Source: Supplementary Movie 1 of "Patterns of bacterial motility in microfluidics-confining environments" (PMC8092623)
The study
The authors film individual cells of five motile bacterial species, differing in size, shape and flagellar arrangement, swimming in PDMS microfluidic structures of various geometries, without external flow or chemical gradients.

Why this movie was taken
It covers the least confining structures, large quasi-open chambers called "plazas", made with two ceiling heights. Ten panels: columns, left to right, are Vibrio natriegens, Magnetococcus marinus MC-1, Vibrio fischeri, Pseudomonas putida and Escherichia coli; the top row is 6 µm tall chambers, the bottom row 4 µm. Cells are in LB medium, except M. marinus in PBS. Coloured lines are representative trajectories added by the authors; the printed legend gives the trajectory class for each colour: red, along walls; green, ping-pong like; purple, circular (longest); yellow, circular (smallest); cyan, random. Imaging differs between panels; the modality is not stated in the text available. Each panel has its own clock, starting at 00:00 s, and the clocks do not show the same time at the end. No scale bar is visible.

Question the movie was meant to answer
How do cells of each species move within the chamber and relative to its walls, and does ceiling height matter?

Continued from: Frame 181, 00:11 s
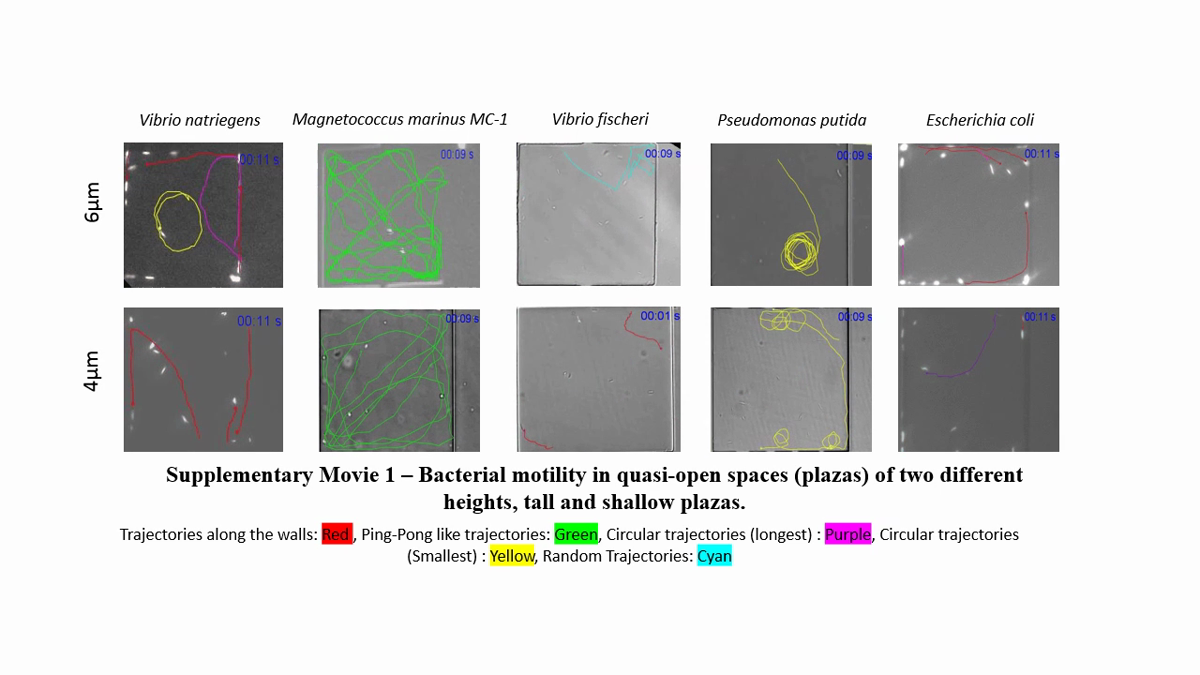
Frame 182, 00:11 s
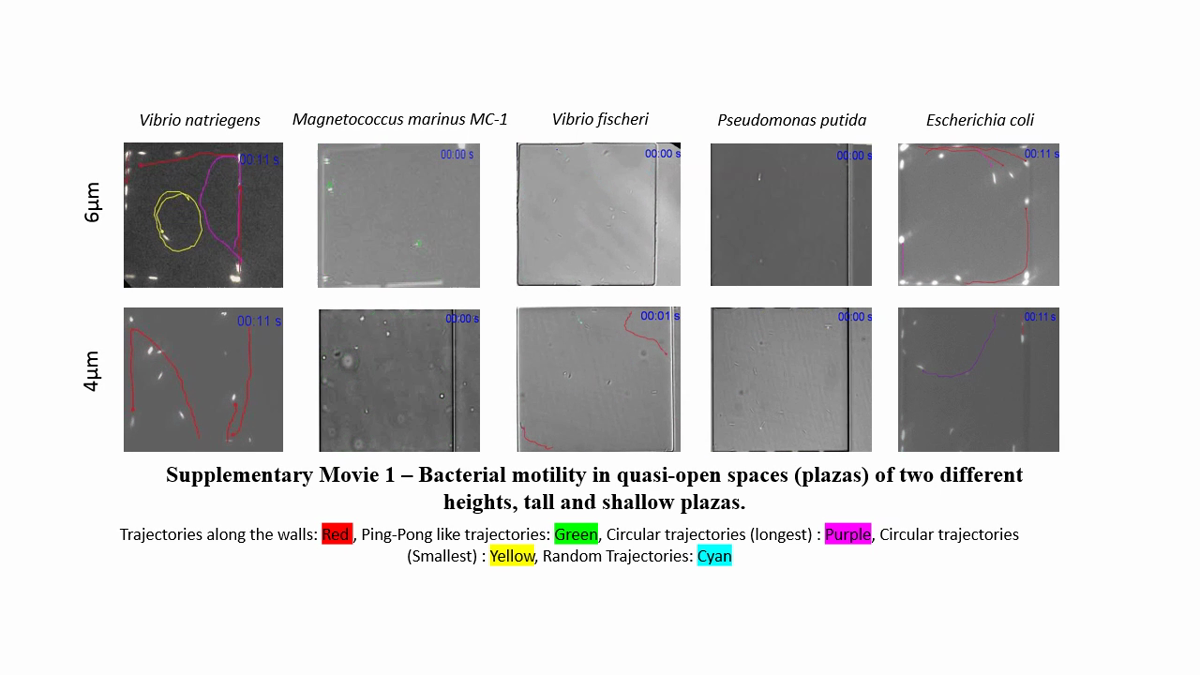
The tall-chamber *V. natriegens* cell leaving the top wall is still swimming steadily and now nears the far corner, so peeling off has not interrupted its thrust. The free cell adds a little to its second lap in the same sense. In the shallow chamber, one cell continues down its side wall while the two neighbours on the far side still move in opposite directions, again arguing against drift.

Shallow-chamber *E. coli* barely extends its arc, and *V. fischeri* there runs slightly farther along the wall near the lower corner.

*M. marinus*, *P. putida* and tall-chamber *V. fischeri* lose their tracks only because their clocks return to zero. Their recordings start again from the beginning, so from here on these panels repeat earlier cells and add no independent evidence.

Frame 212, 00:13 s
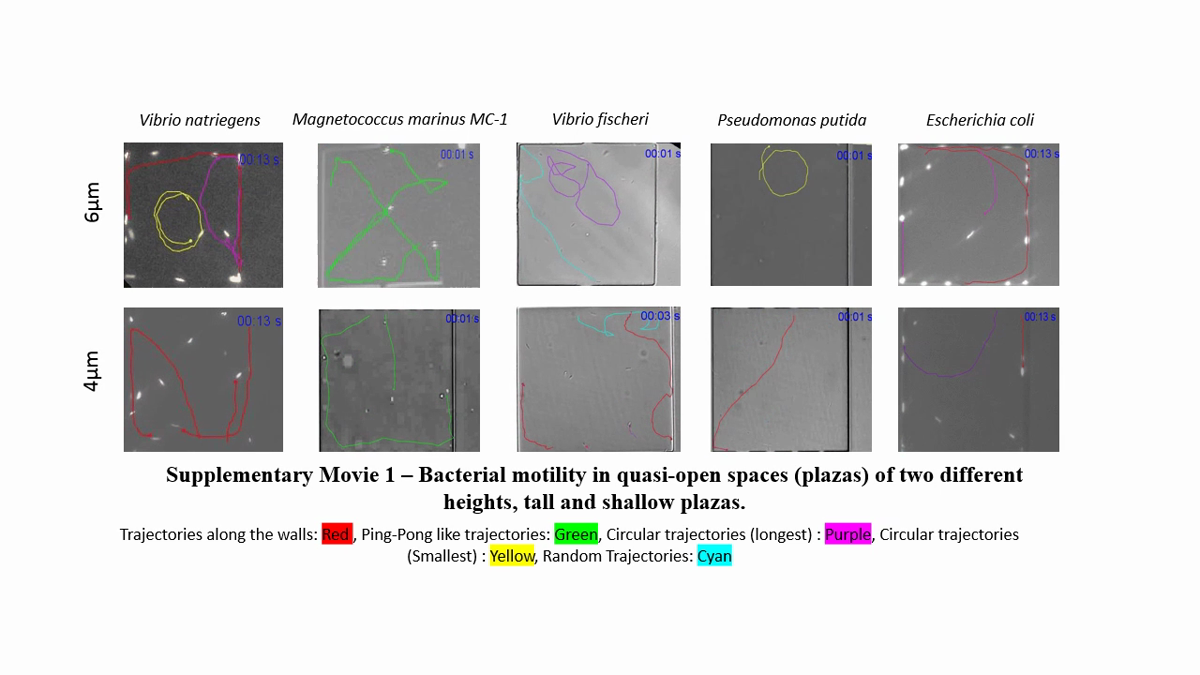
Tall-chamber *V. natriegens* shows that leaving one wall can simply deliver a rod to the next. The cell that peeled off the top wall cuts across the corner, meets the adjoining side wall and turns down it, so its departure was brief. Near the opposite lower corner, the wide-looping cell, now lying along the wall, meets the cell emerging from the corner cluster. One of the two then leaves upward and inward, close to the looper's earlier path, while the cluster keeps an arm pointing up the wall. The drawn track treats the departing cell as the looper. If so, it backed out without visibly turning its body around, as a flagellar reversal would do; but the two may instead have slid past each other, with no reversal at all. The free cell keeps lapping in the same sense.

In the shallow chamber, one *V. natriegens* cell rounds the lower corner while another descends to the bottom wall and follows it in the opposite direction. Corners thus need not trap cells.

*E. coli* adds an inward arc from near the top wall when tall, turning clockwise and probably reflecting surface torque, and a side-wall run when shallow.

*M. marinus*, *P. putida* and *V. fischeri* redraw their original paths as their recordings replay.

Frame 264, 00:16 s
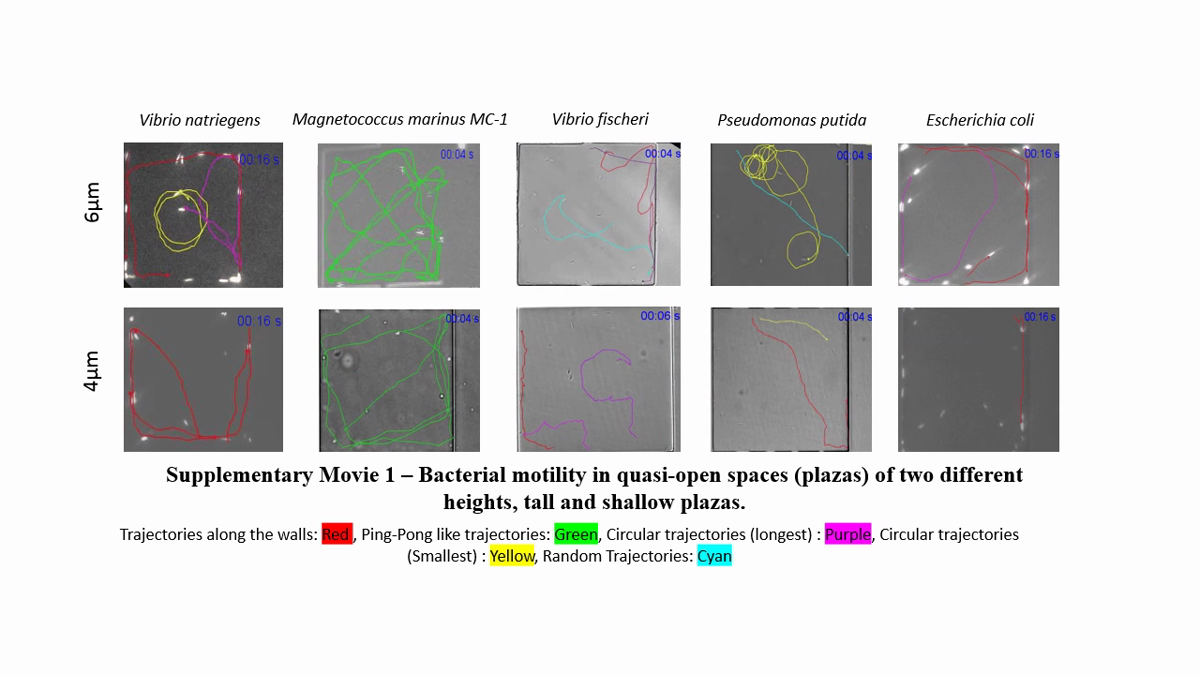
Wall guidance carries one tall-chamber *V. natriegens* cell almost all the way around: having climbed one side and crossed the top, it descends the opposite wall, rounds the corner and starts along the bottom. Continued thrust probably realigns it at each corner. The cell labelled as the wide-looper bends inward into the free cell's circle, with the same turning sense as before. In *P. putida*, which also has polar flagella, pushing and pulling cells curve in opposite directions near a coverslip (PMC5711944); an unchanged sense therefore argues that the two cells slid past each other at the wall rather than that one reversed. The looper and the free cell pass closely, yet the free cell starts a third lap, again after about 8 s and slightly wider on that side.

In the shallow chamber, two *V. natriegens* cells pass in opposite directions along the bottom wall; one then rounds the corner and climbs, so neither encounter nor corner stops them. A third swims up through the interior and reaches the side wall near its upper corner.

Two tall-chamber *E. coli* bend the same way, clockwise: one sweeps down from the top wall through the interior to the bottom wall, while another, after climbing the opposite side wall, peels off near its upper part. The shallow chamber retains only its wall track. The other species are replaying earlier footage.

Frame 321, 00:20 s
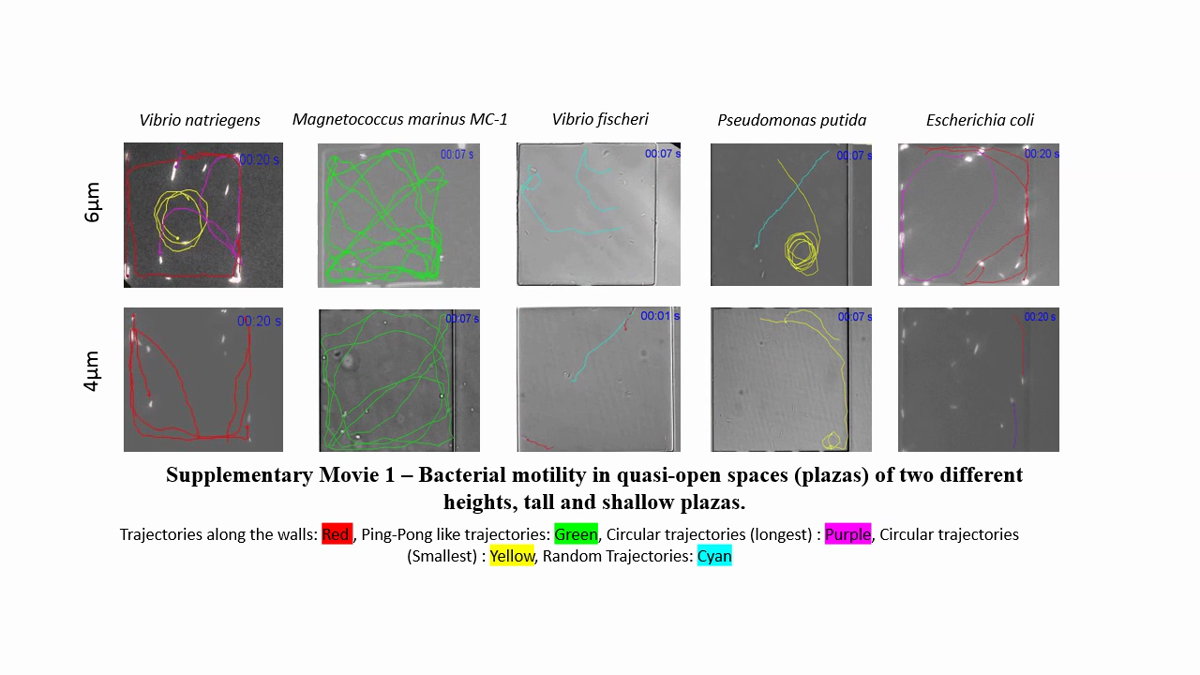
One tall-chamber *V. natriegens* cell has now followed the bottom wall to the far corner and, by its track, turns up the side wall it started from, completing a perimeter circuit. Wall retention thus outlasts four corners and one brief detachment, as expected if steady thrust keeps realigning the rod. The wide-looping cell and the free cell swim side by side down one edge of the free cell's circle, then part: one goes on around the circle and the other heads straight down toward the bottom wall. Neither changes turning sense, though during the close pass the two tracks could have been exchanged.

In the shallow chamber, the cell that crossed the interior to the side wall turns at the upper corner and swims back into the open, while the wall-follower that had rounded the lower corner keeps climbing below it. Another rounds the opposite lower corner and starts up that side.

Tall-chamber *E. coli* crosses obliquely from the bottom to the side wall and turns down along it, while a second cell rises off the bottom wall. In the shallow chamber, one cell follows the wall down to its corner, while another, labelled circular, heads upward just inside it; opposite directions again argue against drift.

*M. marinus*, *P. putida* and *V. fischeri* are replaying earlier paths, so they add no independent test of ceiling height.

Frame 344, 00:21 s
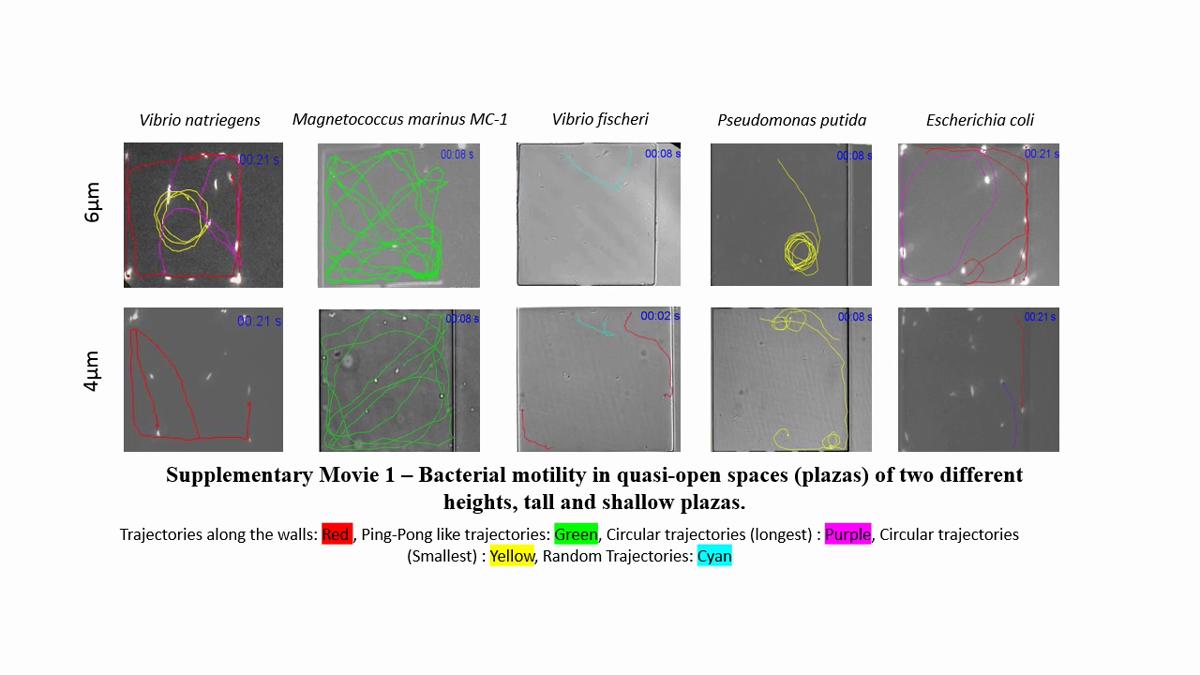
Wall release and wall capture both continue in *V. natriegens*. In the tall chamber, an unusually long cell, about twice its neighbours' length and perhaps close to dividing, swims down from the top wall to the free cell's circle. It is classed as circular, but its path is still almost straight. The perimeter swimmer's track climbs the side wall and begins to slant off it below the upper corner. The free cell extends its lap with unchanged sense, while the wide-looping cell nears the bottom wall. In the shallow chamber, the cell that left the upper corner crosses back almost to the bottom wall, while another, past the lower corner, climbs the opposite side. Walls therefore redirect these swimmers without holding them permanently.

*E. coli* now turns tightly in the tall chamber: the cell that rose off the bottom wall curls up, over and back down through most of a small loop. It turns counterclockwise, whereas the broad arcs in this chamber are clockwise. In *E. coli*, swimmers at a solid surface turn clockwise seen from the liquid side (PMC13078776), so these cells may be using opposite horizontal surfaces, although a tumble could also have helped turn this one. Shallow-chamber *E. coli* bends inward from the side wall as it climbs, the first real support for that cell's circular label.

The other species are still replaying.

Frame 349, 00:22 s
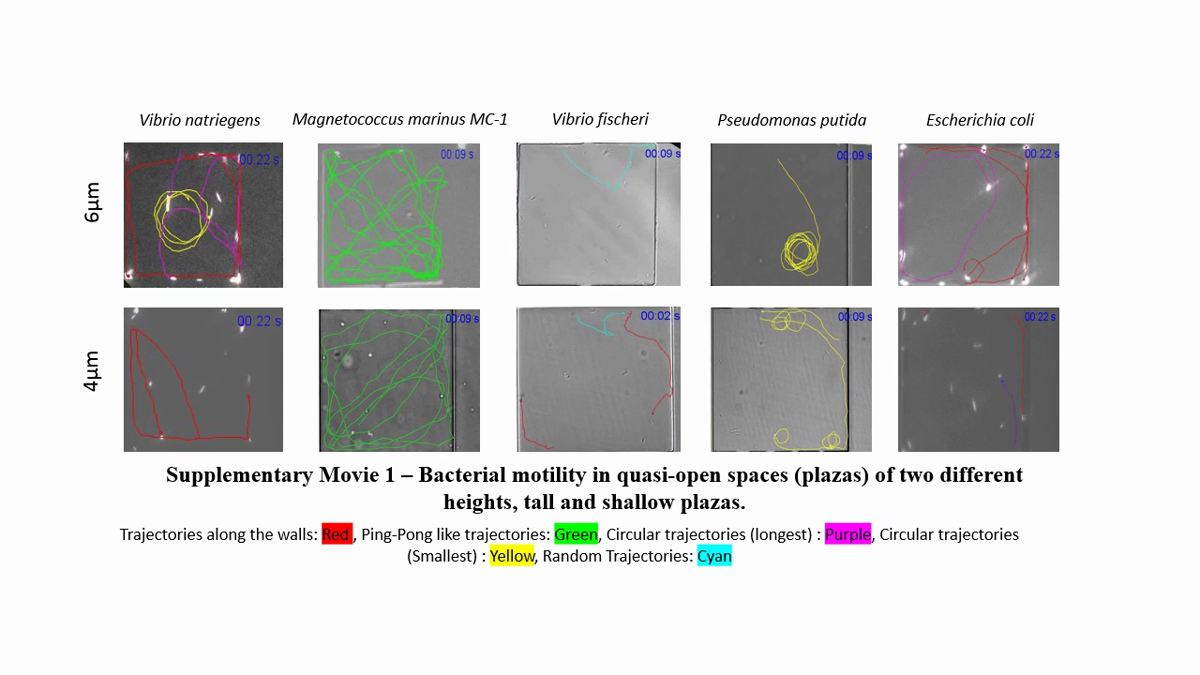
Wall guidance in tall-chamber *V. natriegens* loosens at a corner. The wall-follower that climbed the side wall has slanted off below the upper corner and now reaches the top wall. By its track it is the perimeter swimmer on a second lap, though it met another cell at the lower corner, so its identity is not certain. Surface torque or a small tilt could turn the rod before the corner forces it to, so wall-followers need not trace every corner. The circling cell adds only a little to its lap.

In the shallow chamber, the cell that crossed back from the upper corner now essentially reaches the bottom wall, while the one on the opposite side barely climbs, perhaps slowed by contact with the wall.

*E. coli* advances only slightly, its small loop in the tall chamber curling on down toward the bottom wall. *M. marinus*, *P. putida* and *V. fischeri* replay earlier footage and add no new evidence about ceiling height.

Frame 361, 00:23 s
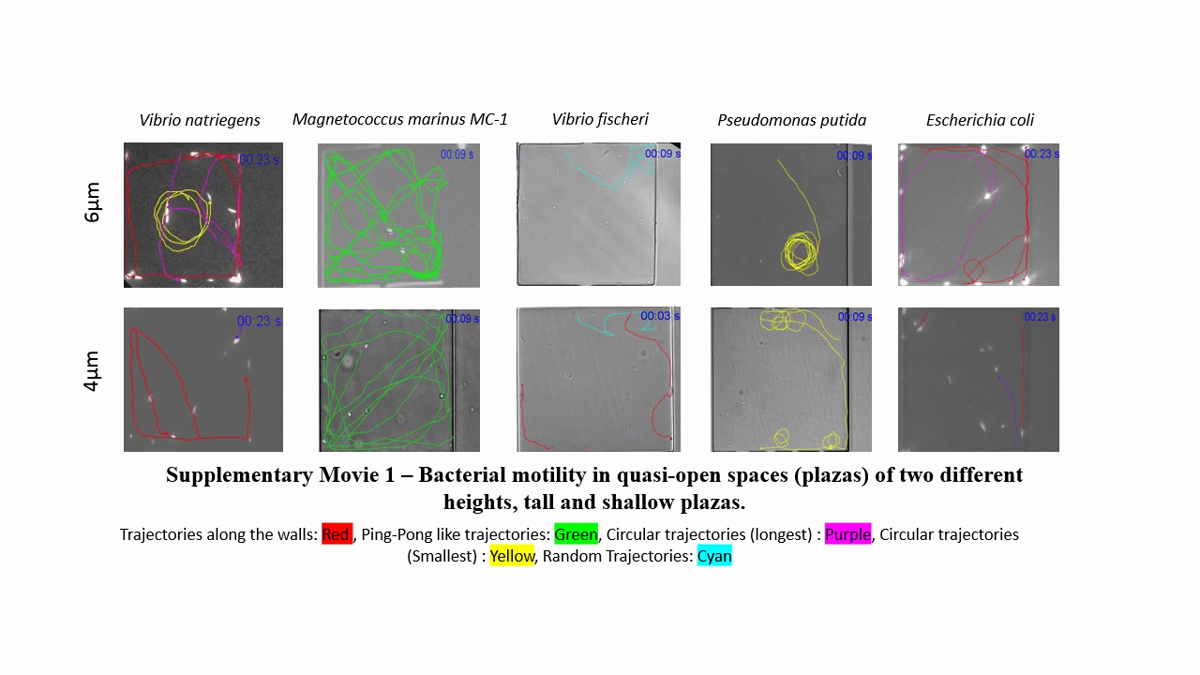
Wall capture repeats in shallow-chamber *V. natriegens*. The cell that recrossed from the upper corner meets the bottom wall and now creeps along it, so its body has probably been turned parallel by contact while thrust continues. The cell on the opposite side wall climbs only slightly, and near that side's upper corner another begins a short downward path. That path is classed as circular but is still too short to show curvature. In the tall chamber, the wide-looping cell reaches the bottom wall, while the circling cell hardly advances.

*E. coli* in the tall chamber shows recapture too: the cell on the small loop comes back down to the bottom wall close to where it left, so its loop is nearly closed and ends at the same wall. The other tall-chamber *E. coli* moves only slightly along its broad arc.

*V. fischeri* swinging back to its side wall and *P. putida*'s extra loops by the shallow top wall repeat earlier footage, so neither is a new test of ceiling height.

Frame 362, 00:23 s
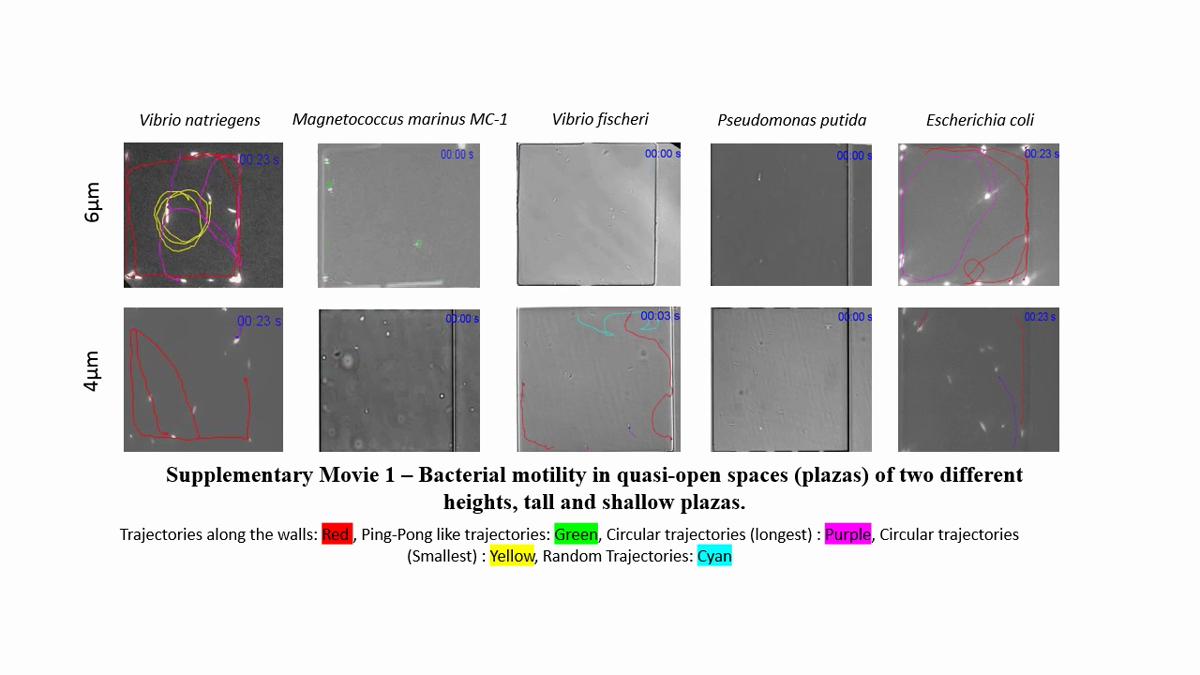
The rods scarcely change. In the tall chamber the *E. coli* that looped off the bottom wall is back on it, its loop now all but closed, so this is only the end of that turn. In the shallow chamber, another *E. coli* extends a short wall-labelled run near an upper corner, too brief to show guidance. *V. natriegens* hardly advances at either height.

*M. marinus*, *P. putida* and tall-chamber *V. fischeri* lose their tracks because their clocks return to zero and the recordings start a third time; shallow-chamber *V. fischeri* is also still replaying. None of this is a change in swimming.

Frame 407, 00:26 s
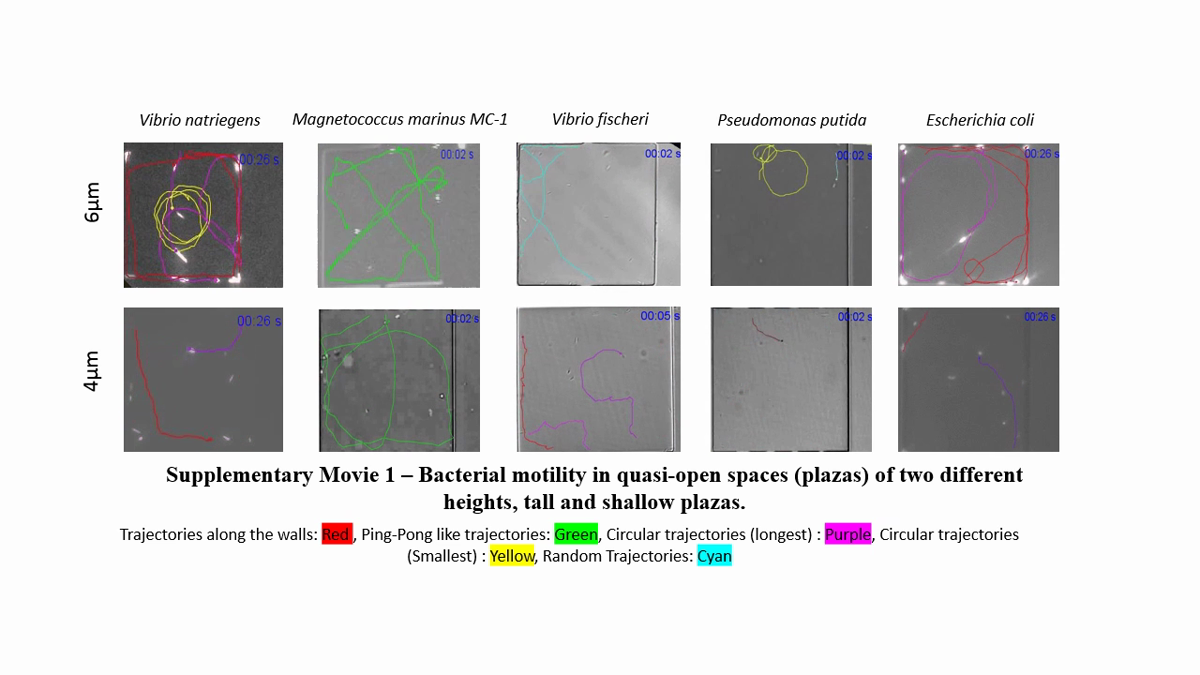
Surface torque now seems to bend three *V. natriegens* paths. In the tall chamber, the free cell rounds the top of its circle and curls inside its earlier laps, with the same turning sense. It may have moved closer to the floor or ceiling, where the torque is stronger, though depth is not visible. The long, bright cell that came down from the top wall now curves along the circle's lower rim in that same sense. The side walls still guide others: the wide-looping cell runs along the bottom wall to the corner, and a cell that had followed the top wall leaves it for the interior.

In the shallow chamber, the cell labelled circular turns from descending to crossing the interior sideways, the first support for its label. The bottom-wall cell keeps following that wall, and another climbs the opposite side toward the upper corner before its track ends.

Shallow-chamber *E. coli* keeps bending inward, then at about 25 s turns sharply upward, against its earlier bend. That abrupt change looks more like a reorientation, perhaps a tumble, than steady surface torque. The cell labelled wall-following slants to a side wall. *M. marinus*, *P. putida* and *V. fischeri* are replays, so they give no independent test of ceiling height.

